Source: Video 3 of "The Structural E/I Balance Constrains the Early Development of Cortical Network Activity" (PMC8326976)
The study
The authors grow rat cortical neurons in culture with different set proportions of inhibitory (GABA) interneurons, and test how this affects cell numbers, synaptic currents and spontaneous network activity over four weeks.

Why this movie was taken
It shows the medium-interneuron network type (T25) after 14 days in vitro. Projection neurons come from the dorsal cortex of wild-type E16 rat embryos; about 20-40 cells from the medial ganglionic eminence of E14 VGAT-Venus rats were added per 100 cortical cells. Cells were loaded with the calcium dye Fluo-4 AM (brighter when calcium rises). The added interneurons also express Venus, a fluorescent protein; the paper does not say how much it adds to this signal. One greyscale field, 20x lens, no drug described. Recordings were taken at 1 frame per second for 4 min; the file's playback speed and scale are not stated, and many frames are repeats.

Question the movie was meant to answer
What spontaneous calcium activity do the neurons in this field show, when, and in which cells?

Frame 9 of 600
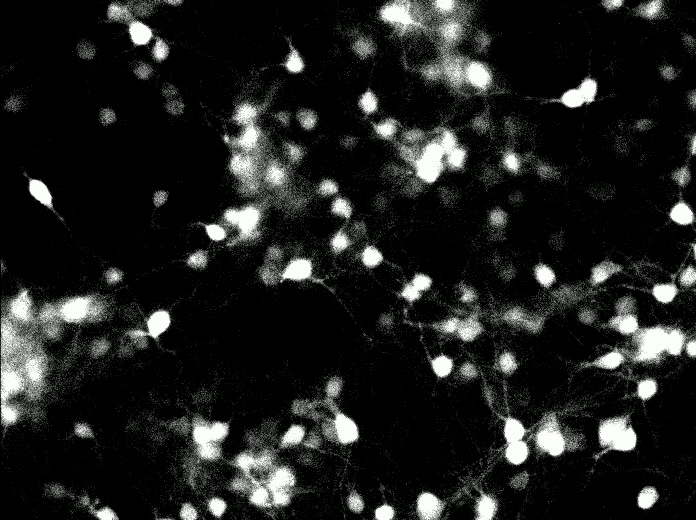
At two weeks in culture, this network mixes glutamatergic cortical projection neurons, which excite their partners, with added GABA interneurons, which by this age normally restrain them, although GABA's switch from depolarising to inhibitory may not be complete. In cultured neurons, recurrent excitation recruits nearly all cells into quasi-synchronous bursts lasting about 200 ms, and their dye signal jumps and then decays slowly (PMC3866384). Spikes open voltage-gated calcium channels and NMDA receptors add further entry, so Fluo-4 brightens within a second.

Here the network fires its first population burst. The field is dark for about three seconds, then about three quarters of the somata brighten in the same one-second sample, in the clumps and in single cells between them, with thin neurites rising too. Resting dye and steady Venus do not show, so each image most likely displays only the increase in fluorescence since the previous second; in a sister culture shown this way, just-active cells become darker than their surroundings and recover over about eight seconds. Brightness therefore marks the size of a calcium rise, not resting level, and a cell whose calcium is falling looks black. Shared timing suggests synaptic recruitment, but one sample per second cannot order the cells.

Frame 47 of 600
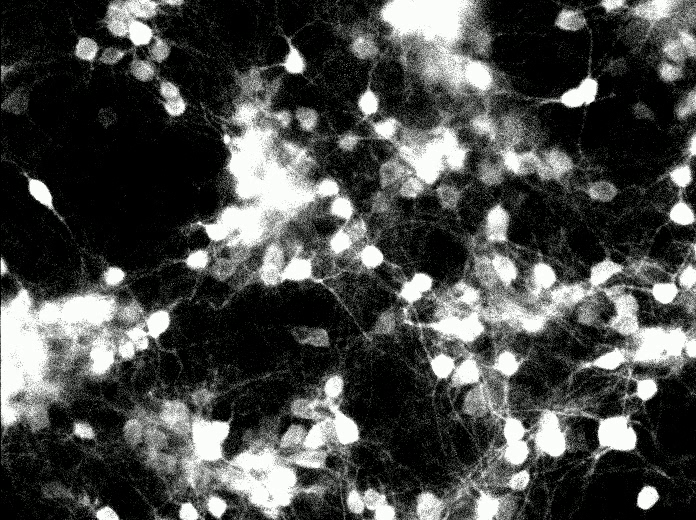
After nearly 15 quiet seconds the network fires a second, larger population burst. About nine in ten somata gain calcium in a single one-second sample, and a dense mesh of dendrites and axons rises with them, as expected if this sample caught the burst near its start, when spikes load thin processes before their calcium clears. Recurrent glutamatergic excitation is the probable cause: in other cortical cultures, blocking AMPA and NMDA receptors stops network bursts (PMC12790722).

The first burst stopped raising calcium within one sample, leaving only a trace in the lone neuron in the cell-poor gap beside the large upper clump. The network then stayed dark except for a faint soma at the top of that clump and a brighter one in the clump across the gap, which rose without recruiting the rest. So single neurons can fire without starting a burst.

The lone neuron does not rise at all here, although it took part in the first burst; it is either left out or not yet recruited. Saturation hides burst size in the clumps. GABA at this proportion evidently does not prevent recruitment of nearly the whole field.

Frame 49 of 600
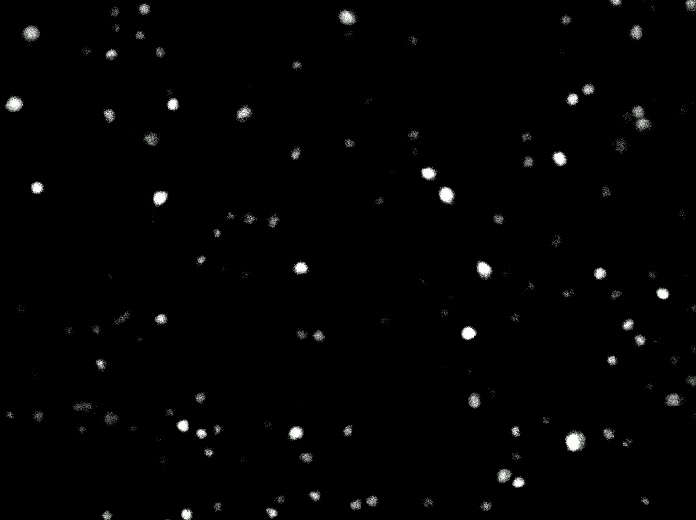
The burst is still unfolding: in the next second calcium goes on rising in about half of the same neurons, while neurites and most of the clumps have stopped rising and so drop out of view. The rising spots are compact, roughly 11 pixels across against 17-21 for well-separated somata in the burst images, and most sit at the centre of a soma that brightened a second earlier. This is probably calcium reaching the nucleus and deep soma after the spikes have filled the processes and outer cytoplasm; in hippocampal neurons, somatic calcium passes freely into the nucleus (PMC1950097). Continued firing in those cells could do the same.

A minority of cells rise for the first time now. The clearest is the lone neuron in the cell-poor gap, which did not change at the burst's onset and is now among the strongest. It was probably recruited late, perhaps through weaker or longer synaptic routes. Recruitment into this burst was therefore staggered across at least two seconds' samples. Cell type cannot be read, because steady Venus does not appear in an image of change.

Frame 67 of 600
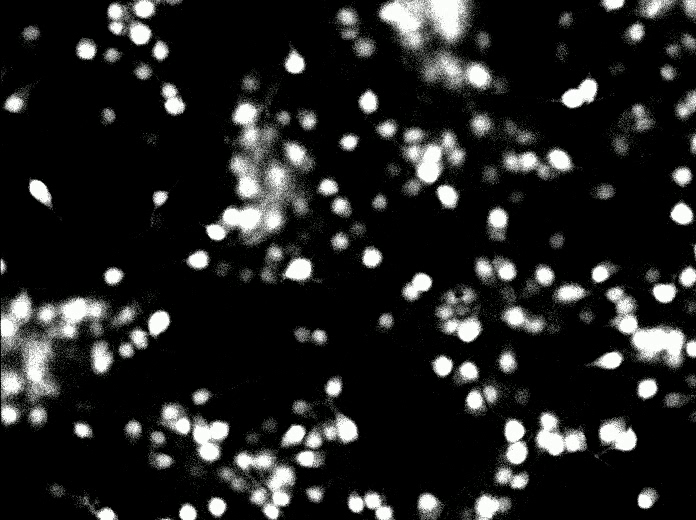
The network fires its third population burst, about eight seconds after the second. Nearly all somata (97%) gain calcium in the same one-second sample after an almost dark interval, so this is shared recruitment, most simply through recurrent glutamatergic synapses.

The neurite mesh is much poorer than in the second burst, and somata appear as clean, compact discs. The sample probably fell later in this burst, when calcium in thin processes had already peaked and begun to clear but somata were still filling. The lone neuron in the cell-poor gap fits that reading: it was absent from the onset sample last time and rose a second later, whereas now it rises strongly together with the network, with a thin process trailing from its soma.

The very strong somata of the previous image are not recovering here; they went dark within a second, as expected once calcium stopped climbing, and most rise again now. So the short gap was enough for the network to burst again, although its cells' calcium may not have returned fully to rest.

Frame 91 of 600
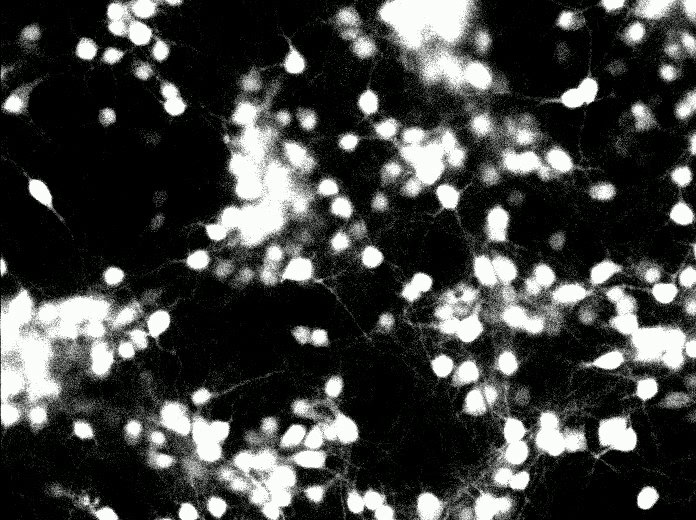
The network fires its fourth population burst, ten seconds after the third, and almost every soma (99%) gains calcium in one sample. The large upper clump fuses as stacked cells add their signals, and thin neurites cross the cell-poor gaps, so calcium rises in processes as well as cell bodies. The richer mesh suggests that this sample, like the second burst, fell nearer the burst's onset than the third did.

Between the bursts the network as a whole was not active. Only the lone neuron in the cell-poor gap kept rising, weakly, for two more one-second samples after the third burst, and then it too stopped. That prolonged rise could be extra spikes after its neighbours had fallen silent, or slow filling of its soma.

In the present burst the lone neuron and the cell beside it rise only slightly. This is a smaller increase in that second, not a fall in its calcium, and late recruitment remains the simplest explanation. Exact firing order inside the second is not resolved. The bursts are now recurring at intervals of about 8 to 15 seconds.

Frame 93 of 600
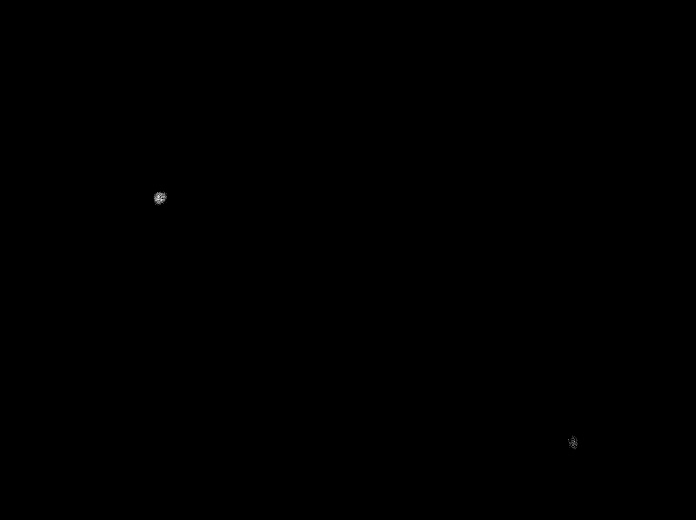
The network burst has stopped raising calcium, and the lone neuron in the cell-poor gap is now rising as its neighbours turn to recovery. The other cells have not lost their calcium this fast; pumps and exchangers need seconds, and a falling signal simply shows as black in an image of increases.

The lone neuron rose only weakly in the burst itself and is now the strongest in the field, and a cell in a lower clump near the opposite edge keeps rising faintly. Both behaved this way after the second burst, when they rose more strongly in the second after onset. The repeat makes a consistent lag more likely than chance: these neurons probably join the burst late, or go on firing after the rest have stopped. Slow filling of the nucleus and deep soma would also prolong the rise, and the lone neuron's signal is now a compact spot without processes.

So the lone neuron follows the network rather than firing out of phase with it. Its cell type is unknown, because unchanging Venus cancels here.

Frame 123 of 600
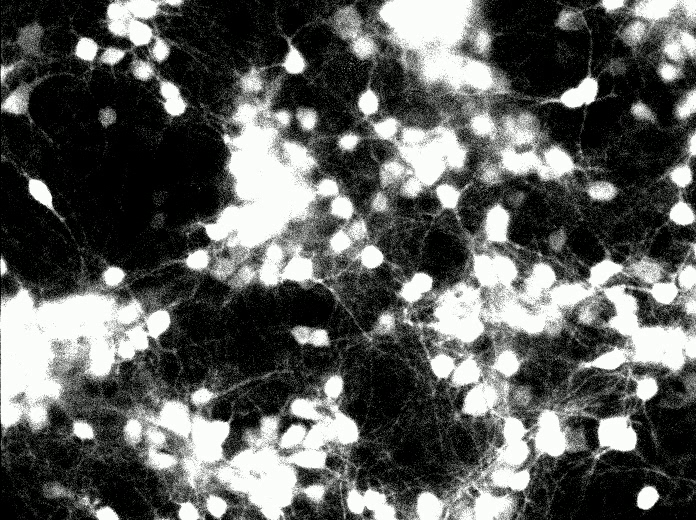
The network fires its fifth population burst, 13 seconds after the fourth, with a nearly silent interval between. About 97% of somata gain calcium in the same sample, and the rise covers more of the field than in any earlier burst: clumps saturate and dendrites and axons form a dense mesh across the gaps. Spikes have therefore loaded processes throughout the culture, and this sample probably lies close to the burst's onset, as in the second burst.

The lone neuron in the cell-poor gap and its close neighbour are again barely raised while the mesh is rich, and the lower-clump cell rises only moderately between saturated partners. When the sample fell late and the mesh was thin, in the third burst, both the lone neuron and the lower-clump cell rose strongly. This pairing of a rich mesh with weak signal in the same cells supports delayed recruitment of these neurons.

The event is a new rise, because the preceding seconds were dark; resting dye and Venus would be visible continuously and cannot account for it. A larger burst, rather than only a better-timed sample, may also contribute to its extent.

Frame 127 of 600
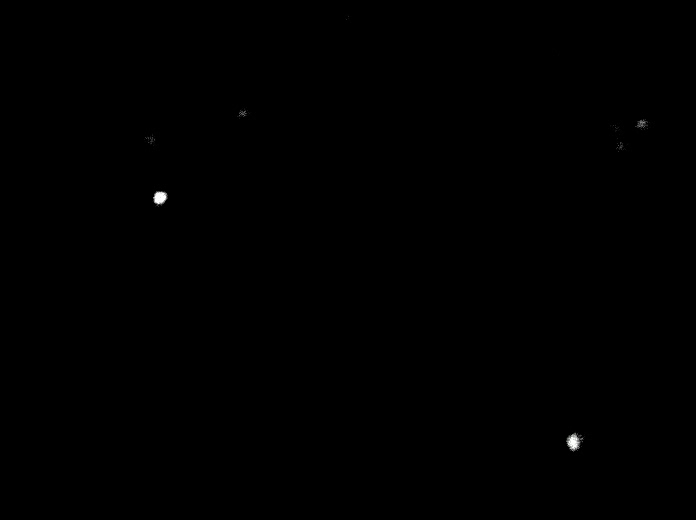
The late followers are completing the fifth burst. One second after nearly every neuron jumped, the lone neuron in the cell-poor gap and the lower-clump cell are the only strong risers, with a few faint somata elsewhere, while the rest of the network has turned to calcium clearance and therefore drops out of an image of increases.

Both cells were weak or moderate at the burst's onset, and both have now lagged after the second, fourth and fifth bursts. That repetition argues that they share a property, such as delayed synaptic drive, longer firing after recruitment or slow filling of the soma. The stronger rise now than after the fourth burst fits the richer mesh of the fifth, whose sample probably fell earlier and left more of their response for the following second.

A separate Venus signal is unlikely, because a stable protein would be present in every image, not only just after bursts. The network's silence in this frame is not evidence that inhibition ended the burst; the movie reports only that most calcium signals stopped rising within a second.

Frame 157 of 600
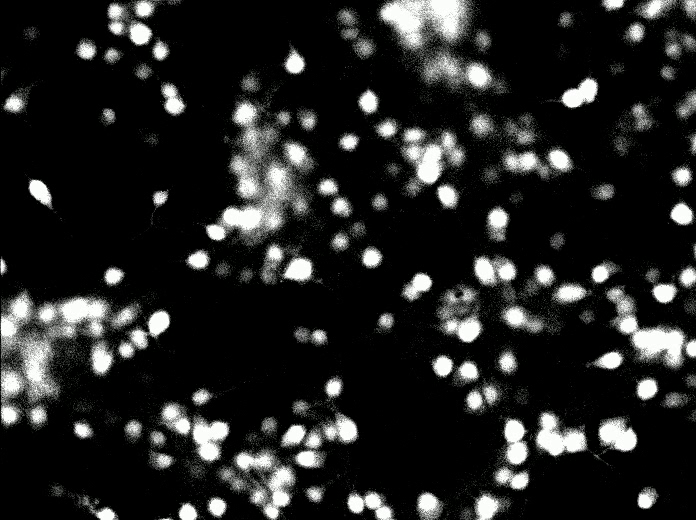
The network fires its sixth population burst, 13 seconds after the fifth. About 96% of somata gain calcium in one sample after a dark interval, again in the same clumps and single cells, so the culture is bursting repeatedly with nearly the same membership.

The neurite mesh is thin, leaving only a few processes and a tapering, pyramidal-like dendrite, while somata are compact and bright. As in the third burst, the sample probably fell late, after calcium in thin processes had peaked. The lone neuron in the cell-poor gap and the lower-clump cell now rise strongly together with the rest. This is the pattern expected of neurons that join late: they are missed by an early sample and included in a late one. A thin process trails from the lone neuron, which supports its being a neuron.

These two cells thus take part in the network's bursts rather than acting separately, but their exact delay is below what one image per second can measure, and their type remains unknown.

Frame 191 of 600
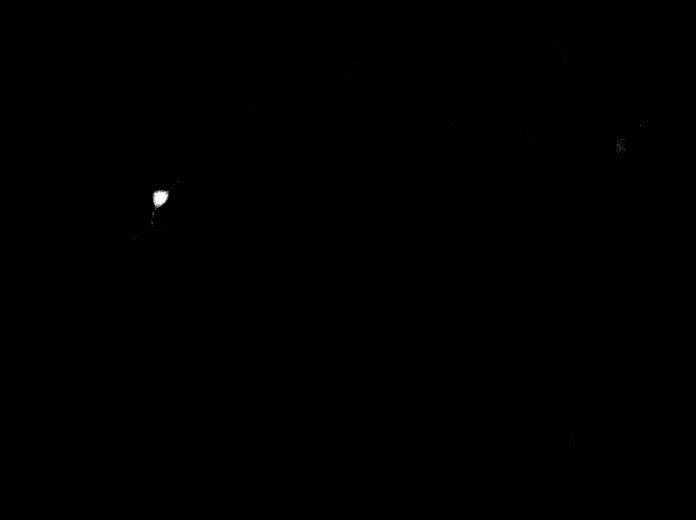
The lone neuron in the cell-poor gap fires by itself while the network stays quiet. Its soma gains calcium up to saturation and thin, broken processes rise on two sides, as expected when spikes open calcium channels in dendrites and axon as well as the soma. This form makes it almost certainly a neuron, though not of known type. The image catches the onset; a smaller rise confined to its soma came about eight seconds earlier.

No population burst occurs in this interval, which at about 14 seconds is already as long as the earlier gaps between bursts. The lone neuron's activity therefore does not need the network, and its strong transient does not ignite one here. Only a faint trace appears in a soma near the far upper corner, and the lower-clump cell that follows bursts alongside it does not rise noticeably.

So the lone neuron has two modes: it is recruited, usually late, in shared bursts, and it also fires alone. Its spread of calcium into processes here contrasts with the compact spot seen in the second after bursts, which fits fresh spiking now and late somatic filling then.

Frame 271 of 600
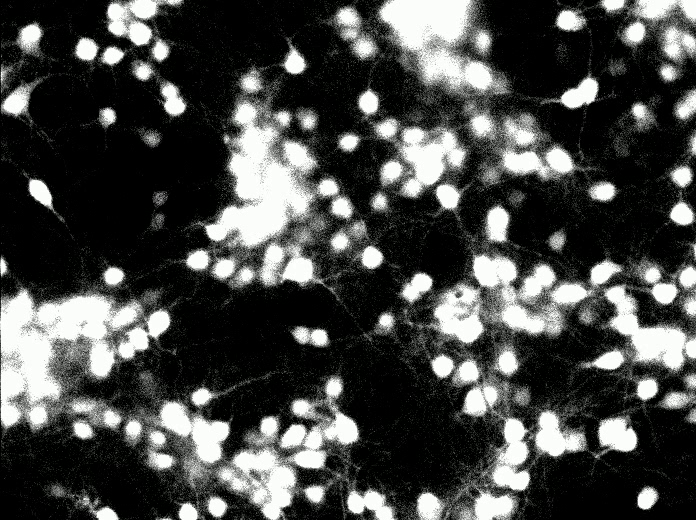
The network fires again after its longest pause so far: this seventh population burst comes 46 seconds after the sixth, where earlier gaps were 8 to 15 seconds. Essentially every soma rises in one sample, and neurites cross the gaps, including the process of the large neuron, so full recruitment survives the slower rhythm. Synaptic depression, inhibition or weaker background drive could lengthen the pause; the movie does not report which.

The pause was not silent. The lone neuron in the cell-poor gap kept gaining somatic calcium for one more second after its solo transient, as a compact spot without processes, then stopped. A neuron at the top of the large upper clump fired alone several times without recruiting the network. Its last rise came in the sample just before the burst, so it could be an early cell in this event, or simply one that fires often.

In the burst the lone neuron rises moderately, beside an equally modest neighbour, while the mesh is fairly rich; this again fits a neuron that joins late. Its lower brightness means a smaller rise in this second, not that its calcium has cleared.

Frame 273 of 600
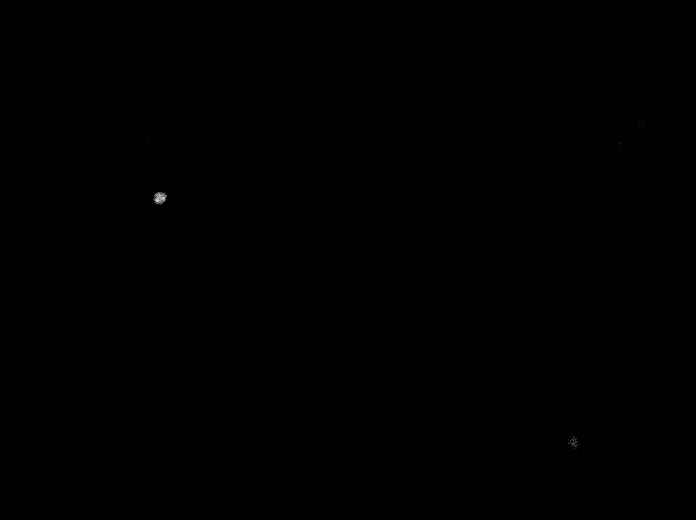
The seventh burst has stopped raising calcium in most neurons, and the same two followers continue: the lone neuron in the cell-poor gap gains further somatic calcium, and the lower-clump cell rises faintly. The lone neuron's signal is a compact, mottled spot without processes, probably the nucleus and deep soma still filling or a few late spikes, in contrast with its solo transient, when calcium also rose in its processes.

This is the fourth burst after which both cells lag visibly, following the second, fourth and fifth. Each time, the burst image showed a rich neurite mesh, so the sample probably fell early and left their response for the next second. The neighbour of the lone neuron rose similarly in the burst but does not continue, so lag is a property of particular cells and not of weak signal.

The other neurons have not gone silent in an instant; their calcium is most likely falling, which this display of increases shows as black. How long clearance takes cannot be read here.

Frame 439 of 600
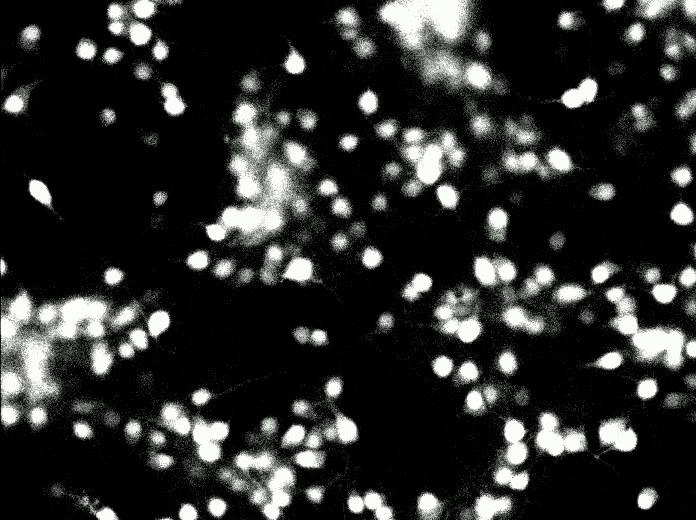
The network has burst three more times, at intervals of 29, 17 and 21 seconds, and this frame is the tenth population burst of the recording. In each, about 99% or more of the somata rise within one sample, so recruitment stays nearly complete while the rhythm is slower and less regular than the first six bursts.

Not all shared activity reaches the whole field. About five scattered somata rose together once without a burst, and between the ninth and tenth bursts about a tenth of the somata rose in a partial event that did not spread further. Excitation therefore sometimes stops short; inhibition, synaptic depression or too few active partners could each explain this. The neuron at the top of the large upper clump brightened clearly one second before the eighth burst, as it had before the seventh, and weakly before the ninth. It may be an early participant, although it also fires without a burst.

The lone neuron in the cell-poor gap rises with the network here, while its near neighbour stays faint and the mesh is thin, matching a late-sampled burst. It also rose a second before the partial event, then contributed little to it, so it both joins bursts and fires separately.

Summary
Cultured cortical neurons excite one another through glutamate synapses while GABA interneurons normally limit that spread. The file holds 240 distinct samples, 2.5 frames each, matching the stated 240 seconds. Each sample most likely shows only the increase in Fluo-4 since the previous one: active cells in a sister culture turn darker than background for several seconds after a burst. Brightness thus marks rising calcium; falling calcium and unchanging Venus are invisible.

The network fired ten population bursts, at about 3, 18, 26, 36, 49, 62, 108, 137, 154 and 175 seconds. The first recruited about 73% of 155 measured somata; each later one recruited 92-100% within one sample. Gaps were 8-15 seconds among the first six bursts, then 17-46 seconds, and no burst came in the last 64 seconds. Calcium stopped rising in most cells within a second or two. Between bursts a few neurons fired alone, and one event near 161 seconds recruited only about a tenth of the somata.

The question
The movie answers it well for timing and participation. The dominant activity is synchronous, nearly whole-field calcium bursts, about 2.5 per minute on average but clustered early. Near-black views are the quiet and recovery periods. The lone neuron in the cell-poor gap rose in all ten bursts or the second after, and also fired alone, for example at frames 191 and 456. A neuron at the top of the large upper clump often rose alone. Firing order within a second, true amplitudes in saturated clumps and recovery time cannot be read. Since Venus cancels, no cell can be called an interneuron or projection neuron, and with no drug the role of GABA in spacing or ending bursts is untested.

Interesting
First, the lone neuron and a lower-clump cell seem to join late. The lone neuron rises weakly in bursts with a rich neurite mesh (47, 91, 123) and strongly with a thin mesh (67, 157); across ten bursts the rank correlation is -0.77. After 47, 91, 123 and 271 both cells keep rising a second later. A rich mesh probably means an early sample. Confidence is moderate; prolonged firing or slow somatic filling could contribute. Imaging at 50 frames per second with patch recording would test this.

Second, at frame 49 calcium still rises in compact spots at the centres of about half the somata, while neurites have stopped rising. Calcium probably reaches the nucleus and deep soma later; somatic rises do enter the nucleus in hippocampal neurons (PMC1950097). Confidence is moderate. A nuclear stain with fast confocal imaging would show it.

Third, the top-of-clump neuron rises clearly one second before the bursts at 271 and 343, and weakly before 156 and 386. Burst-leading neurons are known in other cortical cultures (PMC3704672). Four hits against about one expected by chance is suggestive, but it fires alone often, so confidence is low. Stimulating or silencing that cell would test whether it starts bursts.

